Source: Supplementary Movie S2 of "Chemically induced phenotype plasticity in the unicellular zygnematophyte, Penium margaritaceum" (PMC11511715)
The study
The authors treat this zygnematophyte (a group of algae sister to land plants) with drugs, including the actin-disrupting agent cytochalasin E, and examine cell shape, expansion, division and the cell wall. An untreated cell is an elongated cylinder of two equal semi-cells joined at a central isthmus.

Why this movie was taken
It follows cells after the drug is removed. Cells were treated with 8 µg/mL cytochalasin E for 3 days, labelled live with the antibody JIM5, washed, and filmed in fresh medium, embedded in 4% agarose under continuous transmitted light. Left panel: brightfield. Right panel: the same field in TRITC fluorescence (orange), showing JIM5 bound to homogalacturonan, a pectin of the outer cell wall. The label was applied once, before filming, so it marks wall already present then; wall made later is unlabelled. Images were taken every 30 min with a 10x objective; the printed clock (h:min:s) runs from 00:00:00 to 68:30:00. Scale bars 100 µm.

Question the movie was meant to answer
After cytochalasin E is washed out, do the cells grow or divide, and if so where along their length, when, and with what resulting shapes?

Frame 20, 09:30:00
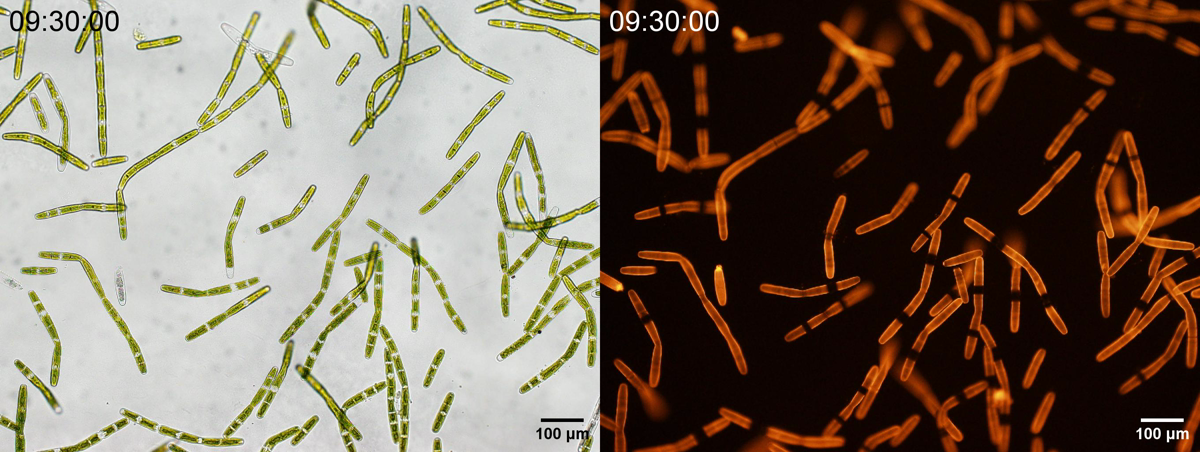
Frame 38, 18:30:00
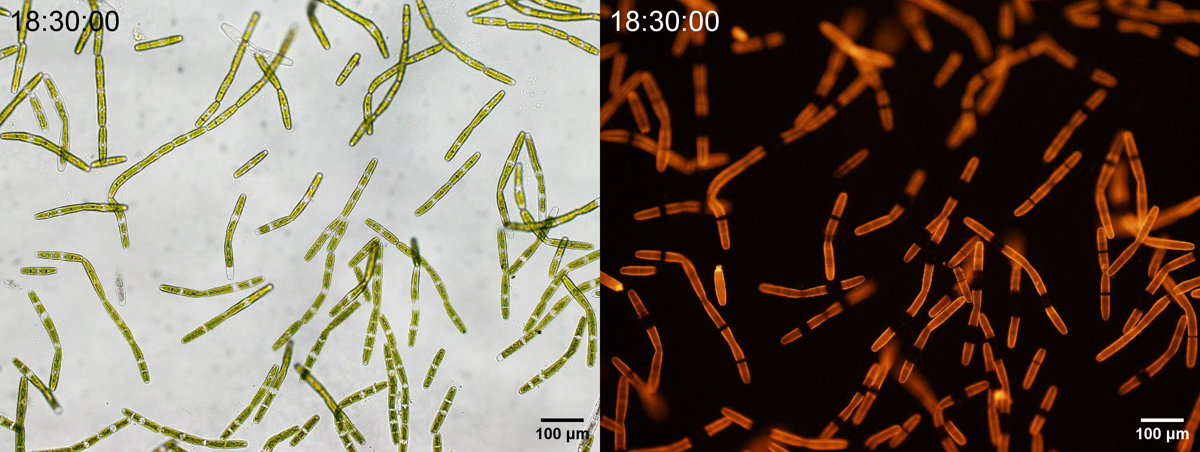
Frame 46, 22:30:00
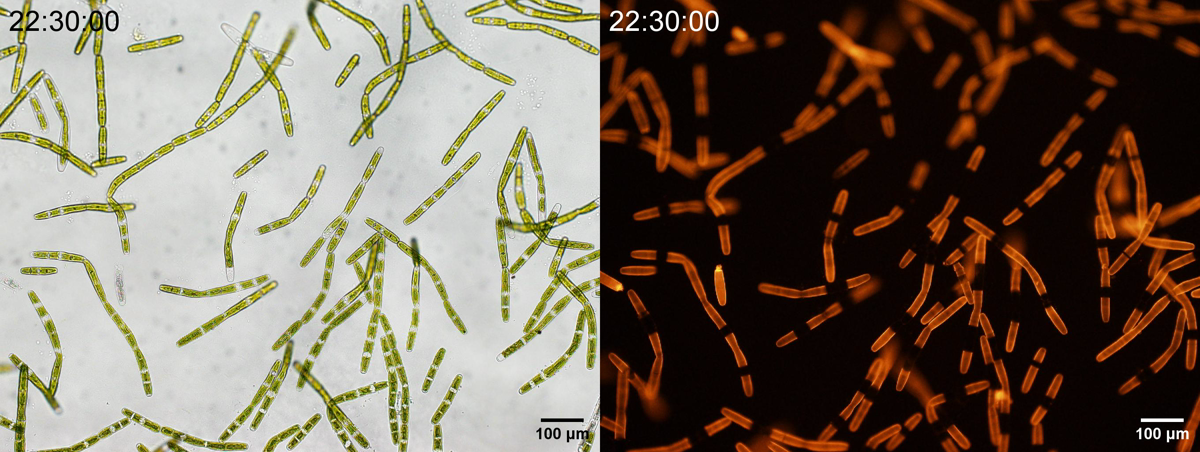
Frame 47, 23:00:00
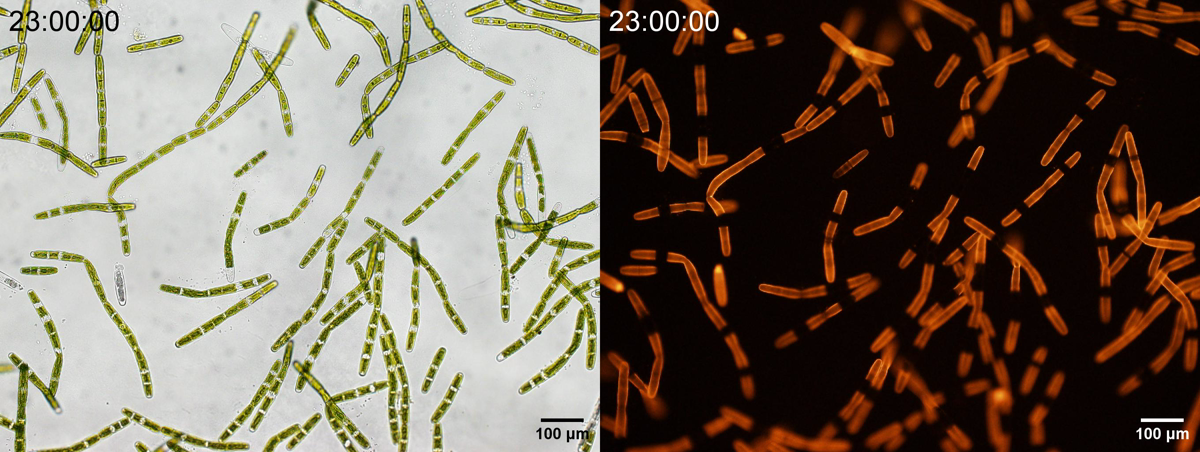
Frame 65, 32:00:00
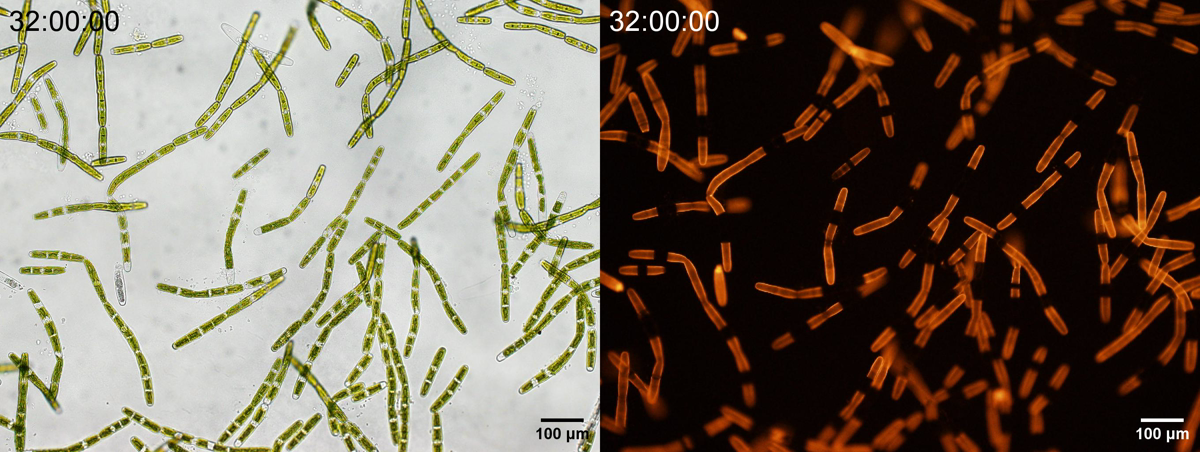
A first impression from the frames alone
Growth zones open in discrete waves across unconnected cells. The notes call recovery asynchronous, but onsets look clustered. Many first rings appear around 03:30-05:30. No new ring is seen in these four cells at 15:30, yet by 17:30-18:30 all of them carry fresh narrow JIM5-free rings. They are unconnected and differ in shape and length. A further set opens around 33:30-37:00. Shared timing without contact suggests gating by a clock, by an earlier light-dark regime, or by cell-cycle stage at washout. Some cells do start between waves (about 22:30 and 27:30), so the gating would be loose. The clustering is seen in a small sample; its cause is inference.

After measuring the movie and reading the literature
Algal growth rings open in shared bursts
After an actin drug was washed out, separate algal cells kept under a constant lamp opened new wall-growth rings in two sharp bursts about 14 hours apart and a looser third, for a reason the movie cannot show.

The cause of the pattern is untested: there is one recovery movie, no drug-free control, no light or temperature log, and no washout at another phase.

Penium enlarges by inserting new wall at a ring. Old wall is orange here, so a new ring is a dark gap that widens. The first reader thought rings in unconnected cells open in waves.

They do. Of 71 openings scored with time hidden, 30 fell at 1.5-6 h and 19 at 16.0-18.5 h, with 5 between 6.5 and 15.5 h and 6 at 20-31 h. A third set is looser: 8 at 33.5-36.5 h, plus 10 of 16 rings opening beside earlier gaps at 36-39.5 h, as daughter zones would. A uniform rate up to 30 h is rejected and well-separated rings keep both main waves. One mode is rejected up to 30 h but not over all times (p=0.13). No focus or brightness step coincides with the second wave.

Open rings also slow and restart. The fraction widening fell from 17 of 17 at 5.5 h to 0.33 at 14.5 h, rose to 0.78 at 20.5 h, fell to 0.19 at 28 h and rose to 0.64 at 38.5 h. Strict grow-pause-grow holds in only 5 of 17 rings for the first pause (paired p=0.06-0.07) and 8 of 27 for the second. Brightfield area confirms the first pause in 4 of 4 quadrants but not clearly the second.

I first read this as a gate acting on every ring. A further test narrows that. Rings first stop at a similar age in both waves (median 6.5 and 8 h), age explains growth as well as clock time does, and four off-wave rings grew in a trough. So shared stopping may just follow shared starting. Restarting is different: it comes at different ages in the two waves (uncorrected), and for wave 1 about when new rings open.

The cells shared 16:8 culture, dark labelling and one washout. A common history fits best. A 24 h clock fits poorly, since peaks are about 15 and 18 h apart. A washout-set cell cycle and an unlogged environment remain open; second-wave onsets run left to right, which an outside or optical cause could give. Drug-treated S1 shows no clear shared stop before about 65 h, but carries no wall label.

The paper says only that division begins around 24 h; Figs 1-4 and the supplement text do not show the bursts. The nearest known work, a Penium review, reports no wall synthesis in the dark and suggests growth oscillations. What is left as new is the timed, shared opening under a constant lamp.

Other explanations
1. Cell cycle or growth bouts synchronised by washout, no clock: about 0.35 (one form of the history explanation). For: similar stop age in both waves; beside-gap rings at 36-39.5 h look like daughter zones; paper puts division near 24 h. Against: wave-1 gaps during the pause are 10-51 um, median 23 um (n=21), small against cells of about 220 um, so the pause is not the end of a doubling; a septum unseen at 10x is possible.
2. Endogenous clock: about 0.2. For: restarts coincide with new openings; Zygnematales carry clock genes. Against: growth peaks near 5.5, 20.5, 38.5 h are 15 and 18 h apart; clock time predicts growth no better than ring age; off-wave rings ignore the troughs.
3. Uncontrolled common environment (temperature, lamp off between frames, agarose): about 0.25. For: wave-2 onset runs left to right (Spearman 0.72, p=0.0005, one of four tests; focus tilt or neighbouring rings could give it). Against: spacing not daily; flat brightfield background, which cannot exclude darkness between frames; S1 shows no such stops.
4. Size class: no support; length 219 vs 249 um, p=0.52, crude tracing.
5. Focus, bleaching or detector artefact: under 0.05; rejected candidates lack the early wave though 5 of 62 fall at 16-17.5 h.

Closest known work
PMC4844280 (passages opened), nearest: Penium wall synthesis does not occur in the dark period, and lateral wall bands 'may very well represent areas of growth oscillations'. Same: stop-start wall growth. Differs: inferred from wall structure and tied to light-dark. Left as new: timed bursts of ring opening across cells after washout under a constant lamp.
PMC10332397 (passages opened): JIM5-TRITC time-lapse of expansion and daughter zones, recovery after Golgi drugs scored at 24 h; no bursts in passages read, its supplementary data not seen.
PMC13639390 (passages opened): Chara branchlet angle oscillates in continuous dim light; organ movement, not wall growth.
PMC5638080 (passages opened): Zygnematales carry GIGANTEA; no growth data.
PMC8309271 (search opening only): circadian gating of the cell cycle in Euglena.

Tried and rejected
My first reading, that a population-wide gate stops open rings at set clock times, did not survive the age test: age and clock explain growth equally and off-wave rings grow through troughs. The first detector run returned nothing. The unfiltered list of 815 tracks was mostly motion, overlaps and focus jumps. S2 brightfield lengths gave only 8 tracks. The area step at 22.5-23 h is a focus jump. Cell size found no support. Detector recall was not measured; one scorer; focus may leak time; two rings of one cell are not independent.

